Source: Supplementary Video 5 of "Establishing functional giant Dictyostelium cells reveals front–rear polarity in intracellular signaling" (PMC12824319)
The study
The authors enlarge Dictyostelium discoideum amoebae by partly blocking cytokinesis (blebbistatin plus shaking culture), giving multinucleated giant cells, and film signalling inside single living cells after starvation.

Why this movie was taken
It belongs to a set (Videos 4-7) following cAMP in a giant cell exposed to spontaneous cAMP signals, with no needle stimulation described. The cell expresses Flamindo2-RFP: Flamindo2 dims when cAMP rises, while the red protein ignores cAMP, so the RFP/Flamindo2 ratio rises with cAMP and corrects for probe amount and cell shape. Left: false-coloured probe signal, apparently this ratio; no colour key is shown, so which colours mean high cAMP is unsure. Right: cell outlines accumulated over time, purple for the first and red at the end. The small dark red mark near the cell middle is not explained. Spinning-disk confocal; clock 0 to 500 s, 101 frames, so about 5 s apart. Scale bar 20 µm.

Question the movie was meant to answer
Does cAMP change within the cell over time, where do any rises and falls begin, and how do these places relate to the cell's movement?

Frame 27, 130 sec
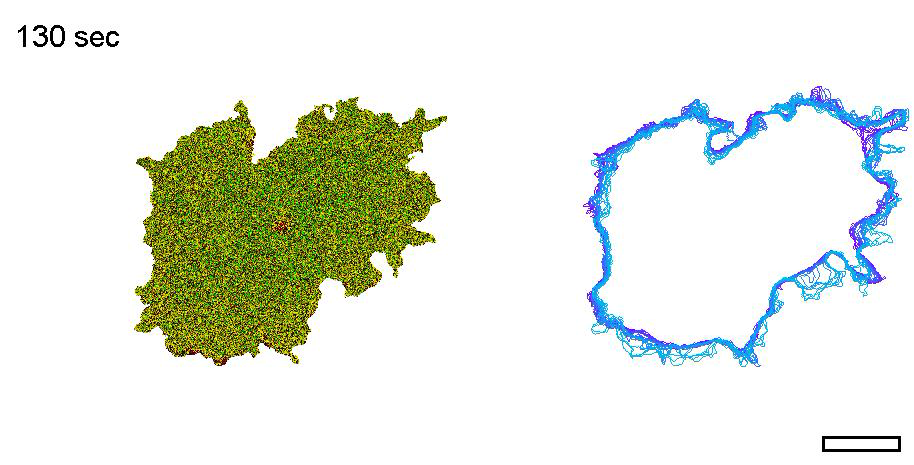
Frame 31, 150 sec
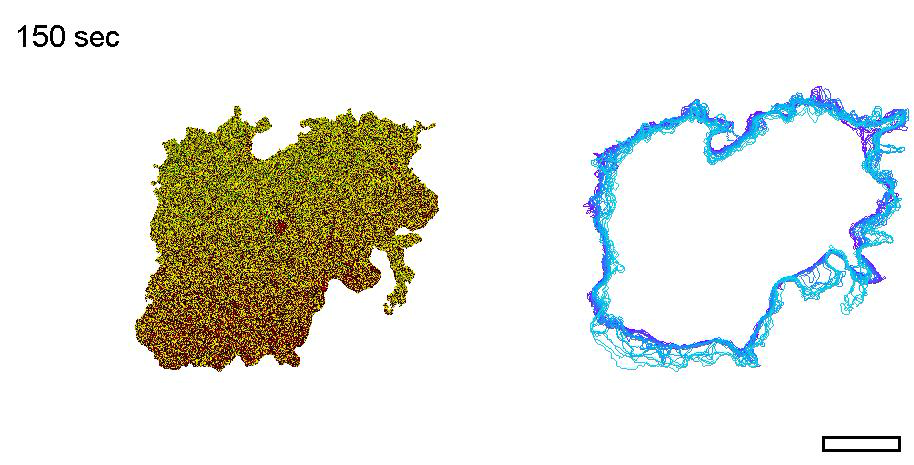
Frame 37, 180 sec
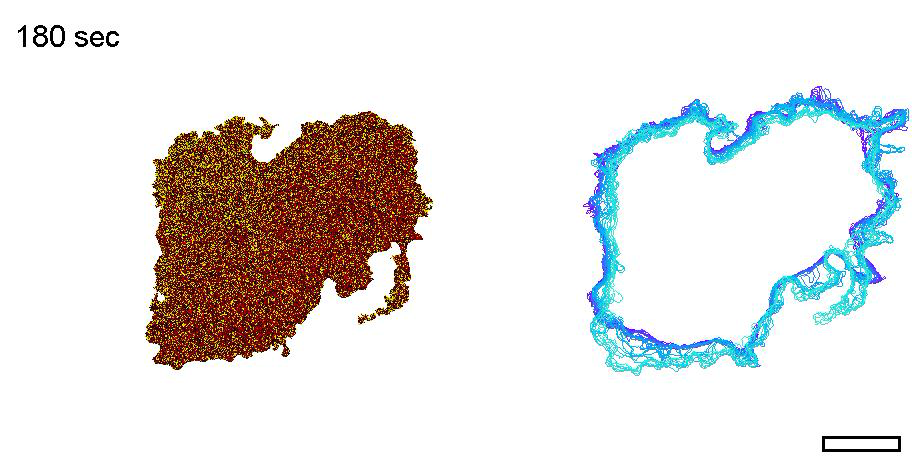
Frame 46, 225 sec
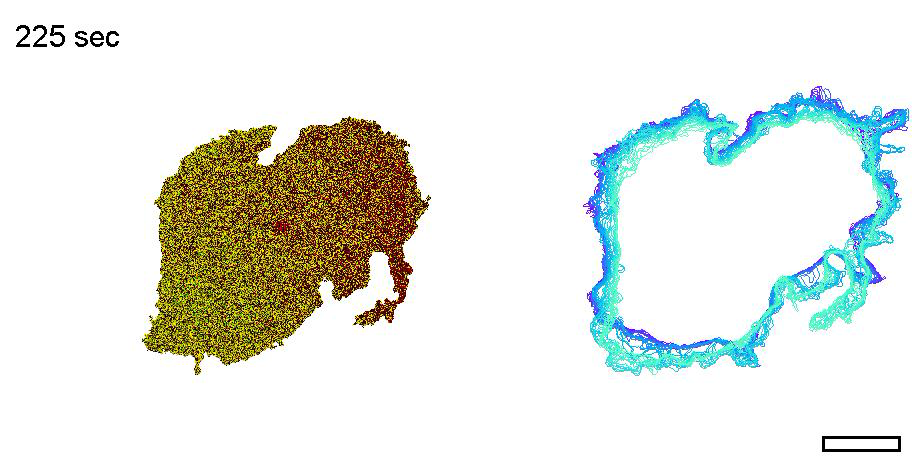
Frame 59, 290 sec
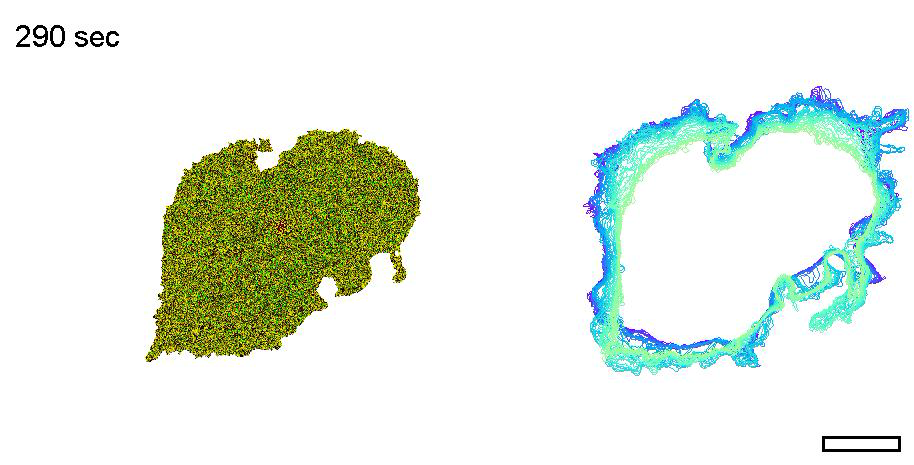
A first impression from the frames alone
The fall does not retrace the rise, so pulse length differs between regions of one cell. Seen: at the peak (195-200 s) the notch-flank corner is still the lowest region. The fall leads from the lower corner and flank (210-225 s), while the arm side stays high until about 240-245 s. The notch-flank corner therefore rises late and falls early, giving a short, weak pulse, and the arm side has a long one. Established: ACA is membrane-bound and controlled by an adapting receptor, whereas RegA is largely a cytosolic phosphodiesterase. Inference: termination seems to have its own spatial control (regional adaptation, RegA activity or external cAMP clearance) and is not a fixed delay after onset. A fixed local pulse carried by one external wave would make the fall follow the rise in the same order.

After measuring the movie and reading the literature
A cell's signal fades in a different direction
In one giant amoeba, in three of four successive pulses, an internal cAMP signal spread upward from the bottom edge but faded sideways from the left side, so it lasted longer in some regions than in others, a mismatch of directions that the source paper already maps.

When a starving Dictyostelium cell receives cAMP it makes a pulse of its own inside. In this giant cell the pulse can be followed region by region. The first reader noticed that it ends in a different order from the one in which it began. That is correct for three of the four pulses recorded from this one cell. What causes it could not be tested here: that needs mutants, a uniform step and washout, or unmasked neighbours.

Using the colour key printed in Supp. Fig. 10a, I converted the movie to relative level and timed half-rise and half-fall in 59 blocks. The rise starts at the bottom and moves up, at 145-159 s. The fall starts at the lower-left flank and moves up and right, at 220-229 s. The directions differ by 76 degrees (CI 60-98). Pulse width runs from about 65 s at the upper-left corner to 79 s on the lower-right, arm side. The upper-left corner also has the lowest peak. The result holds at every threshold, with a decoding-free index, in cell-centred coordinates and among blocks of similar amplitude. The lower corner is not a short-pulse region: it rises and falls early.

Videos 6 and 7 show the same mismatch (74 and 111 degrees), with noisier fits; Video 4 hardly does (15 degrees, CI -3 to 44). Width follows peak level before position is removed (0.70), so a nonlinear probe is not fully excluded, and amplitude in Video 7 is unreliable because the two indices disagree.

The inference that termination is not a fixed delay after onset is thus supported for three pulses of one cell. The authors favour faster clearance at the rear, and their needle experiments support a fall site independent of the stimulus. Here the fall begins 11, 56, 67 and 93 degrees from the direction of movement, never at the rear, though the cell moves only 3-5 µm. An outside cause also remains open: in unmasked stills of the first pulse, neighbours lose signal in roughly the same order, lower left first and top last, judged by eye. Nothing here tests RegA or receptor adaptation.

The finding is already in the paper. Supp. Fig. 11b maps half-times of rise and fall for this pulse and overlays their directions, about 108 and 52 degrees against 107 and 31 here. Regional pulse length is not named in what I read, but is visible in Supp. Fig. 6 and follows by subtraction from Table S4, longer at the front in 3 of 3 other cells. What is left is a modest remark on a similar width pattern and a flank, not rear, origin of the fall.

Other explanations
1. The extracellular field controls the end (outside cAMP clears, or the wave back passes, from another direction): 0.35. For: in Supp. Fig. 10a (pulse 1, unmasked, by eye) the neighbour below left is falling at 215 s with the adjacent flank, the one below right is red until about 225 s, and those above are still red at 230 s. Against: needle experiments in other cells. Untested for this pulse.
2. One fixed-length pulse plus an amplitude gradient or nonlinear probe (high regions cross thresholds early and fall late): 0.15. For: width correlates with peak (0.70; 0.75 in Video 6, 0.54 in Video 7) and the two gradients point similarly. Against: matched-amplitude and plane-removed tests in the main movie; in Video 7 the second index gives the opposite sign (-0.61), so amplitude readings there are unreliable. Raw ratios would decide.
3. Saturation, thickness or motion artefact: below 0.05 in the main movie (not saturated, ratiometric, same in cell-centred coordinates). In Video 7 grey pixels rise from 13% to about 26% at the peak, so partial top-of-scale distortion is possible there.
4. Probe-poor, vacuole-like spots: may explain isolated late blocks near the notch in Videos 4, 6, 7 (inference from the maps), not the smooth gradient in the main movie.

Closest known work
Nearest: PMC12824319 (source; opened, read in part): same cell and movie, rise and fall directions mapped separately. Left as new: only an explicit pulse-width map and its likeness across pulses of one cell.
PMC5445419 (opened, passages): ACA on vesicles gathers at the posterior of polarized cells and cAMP is proposed to be released there; same theme, but no cytosolic pulse timing in the passages read.
PMC11988041 (opened, passages): review; RegA cytosolic and cAMP-specific, inhibited by activated ERK2, PDE1 extracellular, PDE4 facing outward; candidate mechanisms, no subcellular pulse duration in the passages read.
PMC6478855, PMC6345914, PMC10865387, PMC4938087 (not opened, abstract openings only): cAMP waves in populations or pathway models.

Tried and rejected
Brute-force nearest-colour decoding gave no output and was replaced by a lookup table. Saturation, noise, drift, threshold and amplitude were tested in the main movie and do not explain the result. The level-by-level output of a check was cut off during Video 6, so for Video 7 only the half-height fits (two indices) and the angle bootstrap were seen; the matched-amplitude test was seen only for the main movie and Video 4. Peak-time maps were too coarse (R2 0.21). Video 6 frame 1 resembles Video 5 at 235 s (overlap 0.95) and Video 5 frame 1 the end of Video 4 (0.88). Neighbour timing was judged by eye. My fall times (220-229 s) are about 8 s earlier than the paper's map (about 228-242 s), and the fall direction about 20 deg different; I attribute this to compressed decoding, a wider grid and a different fit, without testing it.

